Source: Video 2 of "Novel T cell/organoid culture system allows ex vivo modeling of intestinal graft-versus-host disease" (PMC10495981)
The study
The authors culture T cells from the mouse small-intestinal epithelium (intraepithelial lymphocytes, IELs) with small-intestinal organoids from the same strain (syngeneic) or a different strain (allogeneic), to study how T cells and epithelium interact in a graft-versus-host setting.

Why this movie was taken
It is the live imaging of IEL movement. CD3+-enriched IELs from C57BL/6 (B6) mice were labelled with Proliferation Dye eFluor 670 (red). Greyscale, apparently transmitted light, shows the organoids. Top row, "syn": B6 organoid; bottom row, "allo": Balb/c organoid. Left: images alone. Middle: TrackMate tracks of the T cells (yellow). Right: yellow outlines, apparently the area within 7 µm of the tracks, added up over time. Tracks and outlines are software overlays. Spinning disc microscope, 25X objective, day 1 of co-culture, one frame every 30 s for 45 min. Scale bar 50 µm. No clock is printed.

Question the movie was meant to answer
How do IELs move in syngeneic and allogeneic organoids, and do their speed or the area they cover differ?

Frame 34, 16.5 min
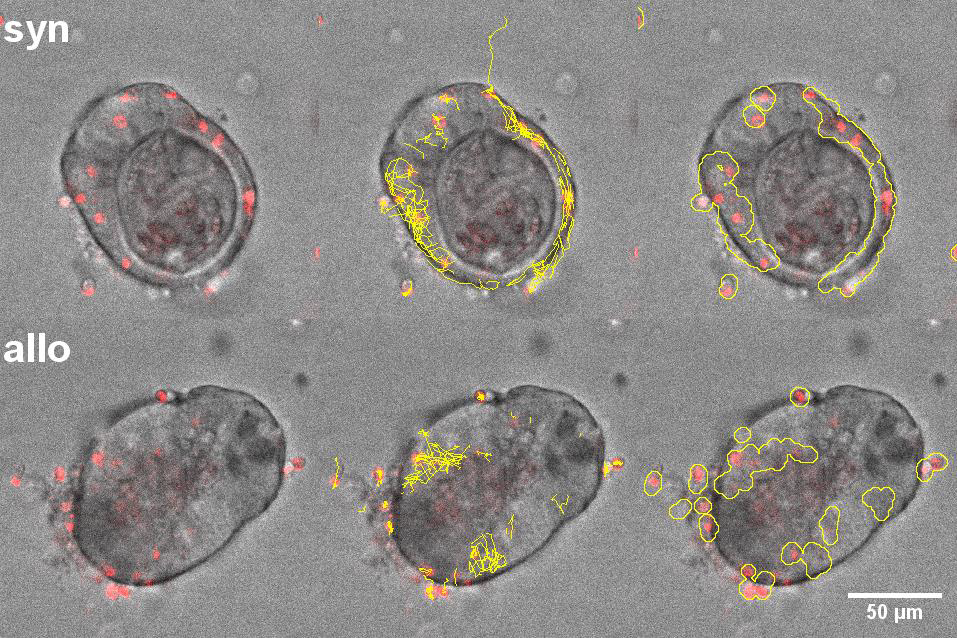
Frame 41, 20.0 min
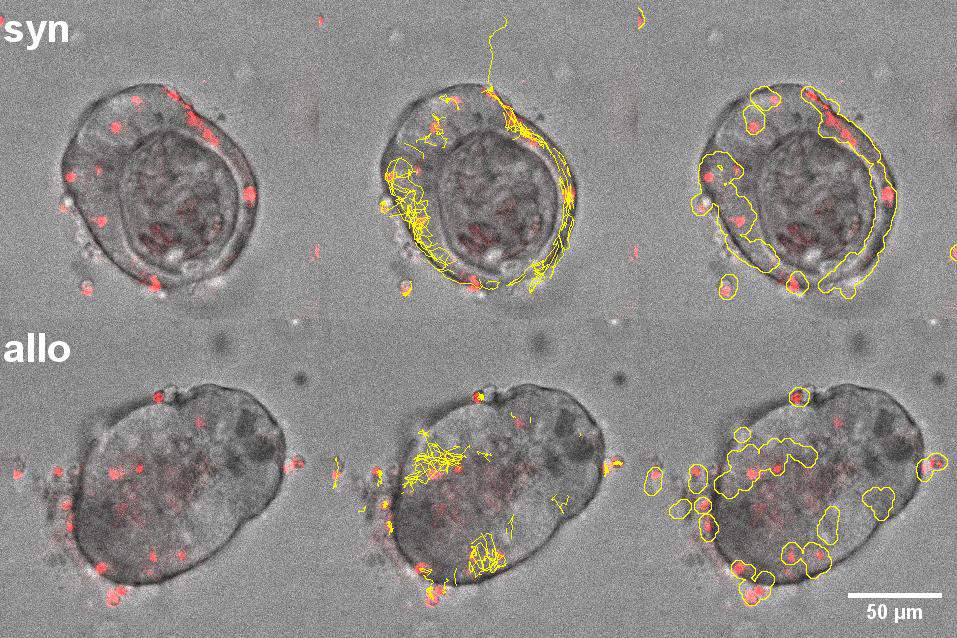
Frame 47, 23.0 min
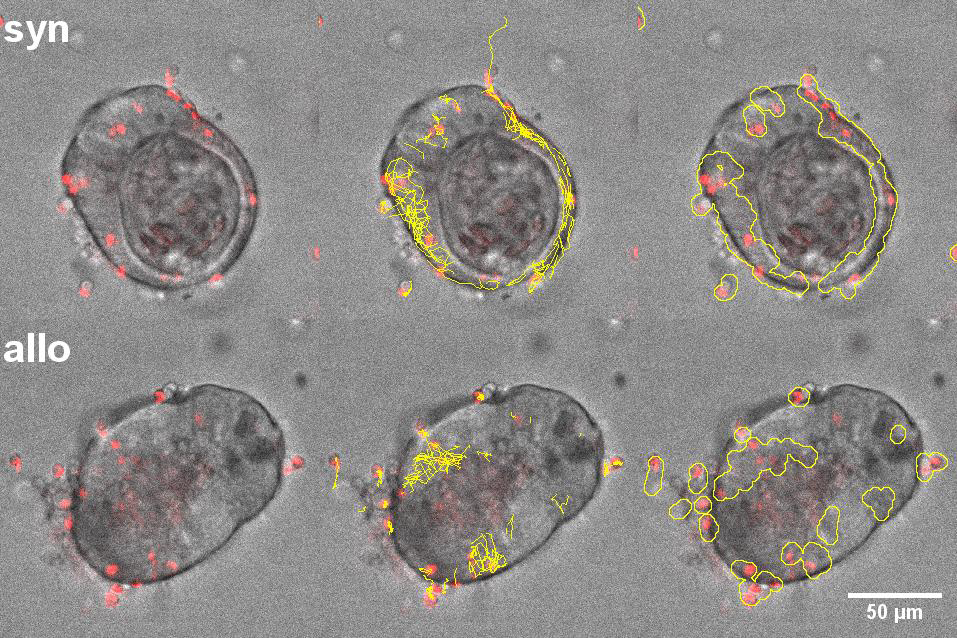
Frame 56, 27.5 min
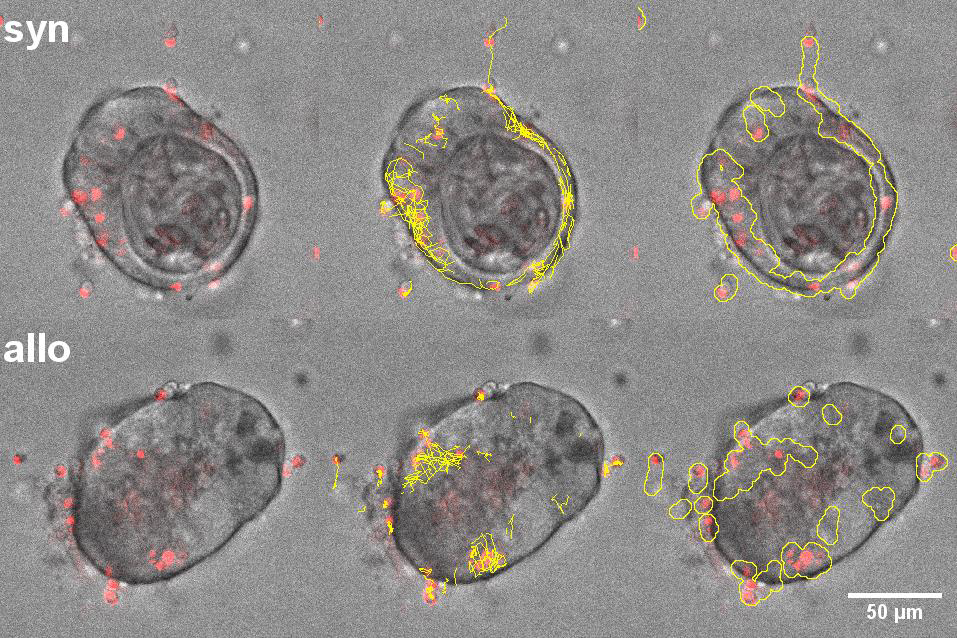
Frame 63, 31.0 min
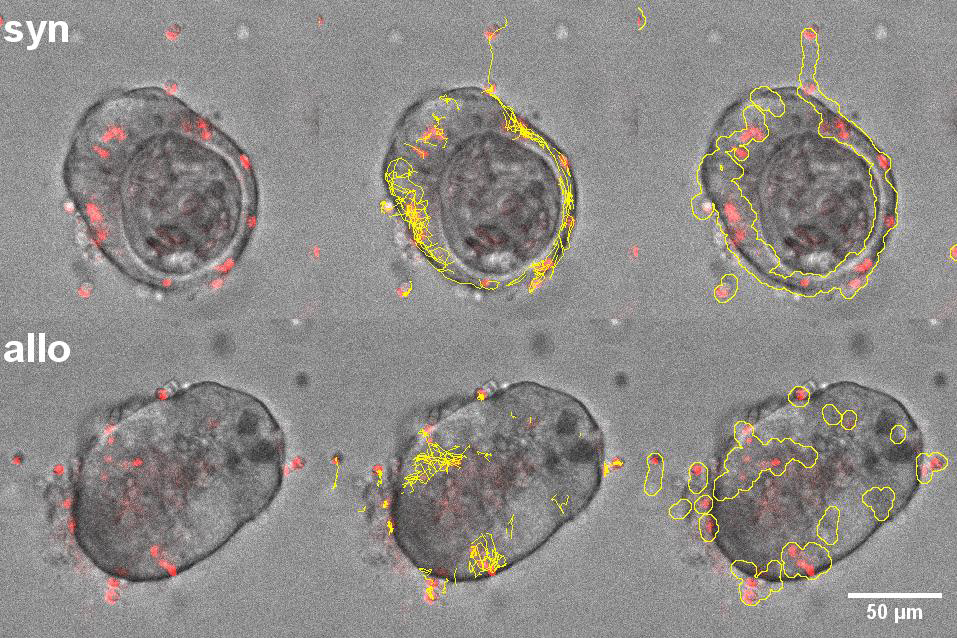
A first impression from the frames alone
Two IELs leave one after the other through the same point of the epithelium. Seen: T cell signal reaches the boundary at about 21.5 min and lies clearly outside by 24-25.5 min. A second signal straddles the same point from about 25.5 min and lies outside by about 29 min. Nowhere else on either organoid shows a clear crossing. Established: T cells can follow one another through gaps in basement membrane opened by earlier cells. Inference: the first cell may find or open a weak point that the second reuses. The background does not mention exit or a preferred exit site, and it bears on how long IELs stay in the epithelium in culture. The crowd next to the site could also make two exits there likely by chance.

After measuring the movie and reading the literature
Two gut T cells emerge through one spot
In one mini-gut grown from the same mouse strain, the two T cells seen to push out through its outer edge did so about five minutes apart and within about 2 micrometres of each other; one crawled away, and the other stayed parked on the spot for about 13 minutes before it was lost from view.

What cannot be tested here comes first: there is no z-stack, no basement-membrane marker and no second time-lapse movie, so whether a real opening exists, who made it and whether it recurs are open.

Intraepithelial lymphocytes patrol the basal side of the gut epithelium. In one syngeneic organoid, 2 of 2 T cells seen clearly to emerge did so at one spot. From about 16 min cells gather in single file along the outer edge. At 21 min the leader sends out a dim protrusion, straddles the edge, separates by 23.5-24 min and crawls away. The next cell does the same: protrusion at 25.5 min, main body outside from 28.5 min. The crossings lie about 0.7 µm apart as imaged, and about 1-2 µm apart after correcting drift, on a perimeter of about 320 µm.

Two parts of the first reading need correcting. Only 1 of 2 cells leaves; the second sits on the spot until 41.5 min and is lost by 43 min. And 'nowhere else' is too firm: an allogeneic site gathers cells in line at the edge, poorly focused and without a clean exit.

Local crowding alone would put a second crossing within 2 µm about 5% of the time, and within 5 µm about 10%, for one pair chosen after the fact. Other measurements also speak against an open route: no third cell comes out, though the parked cell may block it; the red area at the second crossing is large enough for a third cell to overlap; and the queued cells coincide with the dark edge, so they may already have been outside the epithelium.

I infer, at about 45%, that the follower used the gap or gel channel its predecessor had just passed. Surface cells turning into one gel channel is the main rival (28%).

Fig. 7 of the source paper plots the first cell's outward track, but I found no discussion of exit or a shared spot. The same group counted inside-outside transitions earlier. Sequential use of one exit is well documented for neutrophils, and use of small existing holes for phagocytes in fish skin. What is left as new is a single pair of IELs in one organoid. Exit maps in 3D over many organoids would decide whether it matters. Video 1 cannot.

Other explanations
1. Both cells were already outside the epithelium or between it and the gel, and turned into one Matrigel channel. About 28%. For: queued red lies on the dark edge within 0-2 px in most frames. Against: in frames 7-30 cells in this stretch lay within the wall thickness, and the straddling bodies are narrowed. Would need z-stacks.

2. A permanent weak or attractive site used by each independently. About 12%. For: shape of the edge changed there before the first exit. Against: no signal at the site beyond the cells; not the sharpest bend at exit (turn 3°, rank 0.16). Not separable from the best explanation here.

3. Chance in a crowded stretch. About 12%. For: 5% within 2 µm and 10% within 5 µm, post hoc, and queuing makes independence wrong.

4. Surface crawling at another depth, drift or display artefact. About 3%. Against: transmitted-light bodies outside match the red cells, drift about 1.2 µm or less over frames 43-61, no repeated frames. Depth is not measured.

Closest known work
Nearest: PMC6456621 (opened). Neutrophils in mouse venules pass endothelium and basement membrane one after another at the same 'hotspot', including three leaving by one spot within 5 min; it credits earlier pericyte-gap work by Proebstl et al. (not opened). Same: sequential use of one exit at a similar interval. Different: cell type and barrier, and its hotspots needed at least three cells, whereas this movie has two.

PMC8152227 (opened): same group, dye and IEL/organoid imaging. It counts 'transition events' across the organoid edge (Fig. 4C). Same: IELs cross the edge. Different: passages read do not map position, order or reuse.

PMC6581915 (opened): zebrafish macrophages and neutrophils breach the basement membrane zone by proteolysis or through existing 1-4 µm holes. Same: passage through a small opening. Different: tissue, cells, entry.

PMC8941121 (opened): IELs move along the basement membrane; its own finding is exit to the luminal surface in pigs, not basal exit.

PMC8437435, PMC9827561 (abstracts only): endothelial transmigration hotspots.

Left as new: one pair of IELs emerging basally within about 2 µm of each other in an organoid.

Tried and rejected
Drift, repeated frames and display artefact: do not explain it, but drift widens the separation from about 0.7 to about 1-2 µm. Automated boundary tracing first failed on the inner wall and the allo lower right and was redone with a constrained trace. Outside-band signals elsewhere were checked by eye at the syn lower-right edge and the allo upper-left site; no clean exit. Exit at the sharpest bend: not supported. Side of the dark edge: inconclusive. Literature searches on IELs crossing the basement membrane or gut holes found nothing closer.

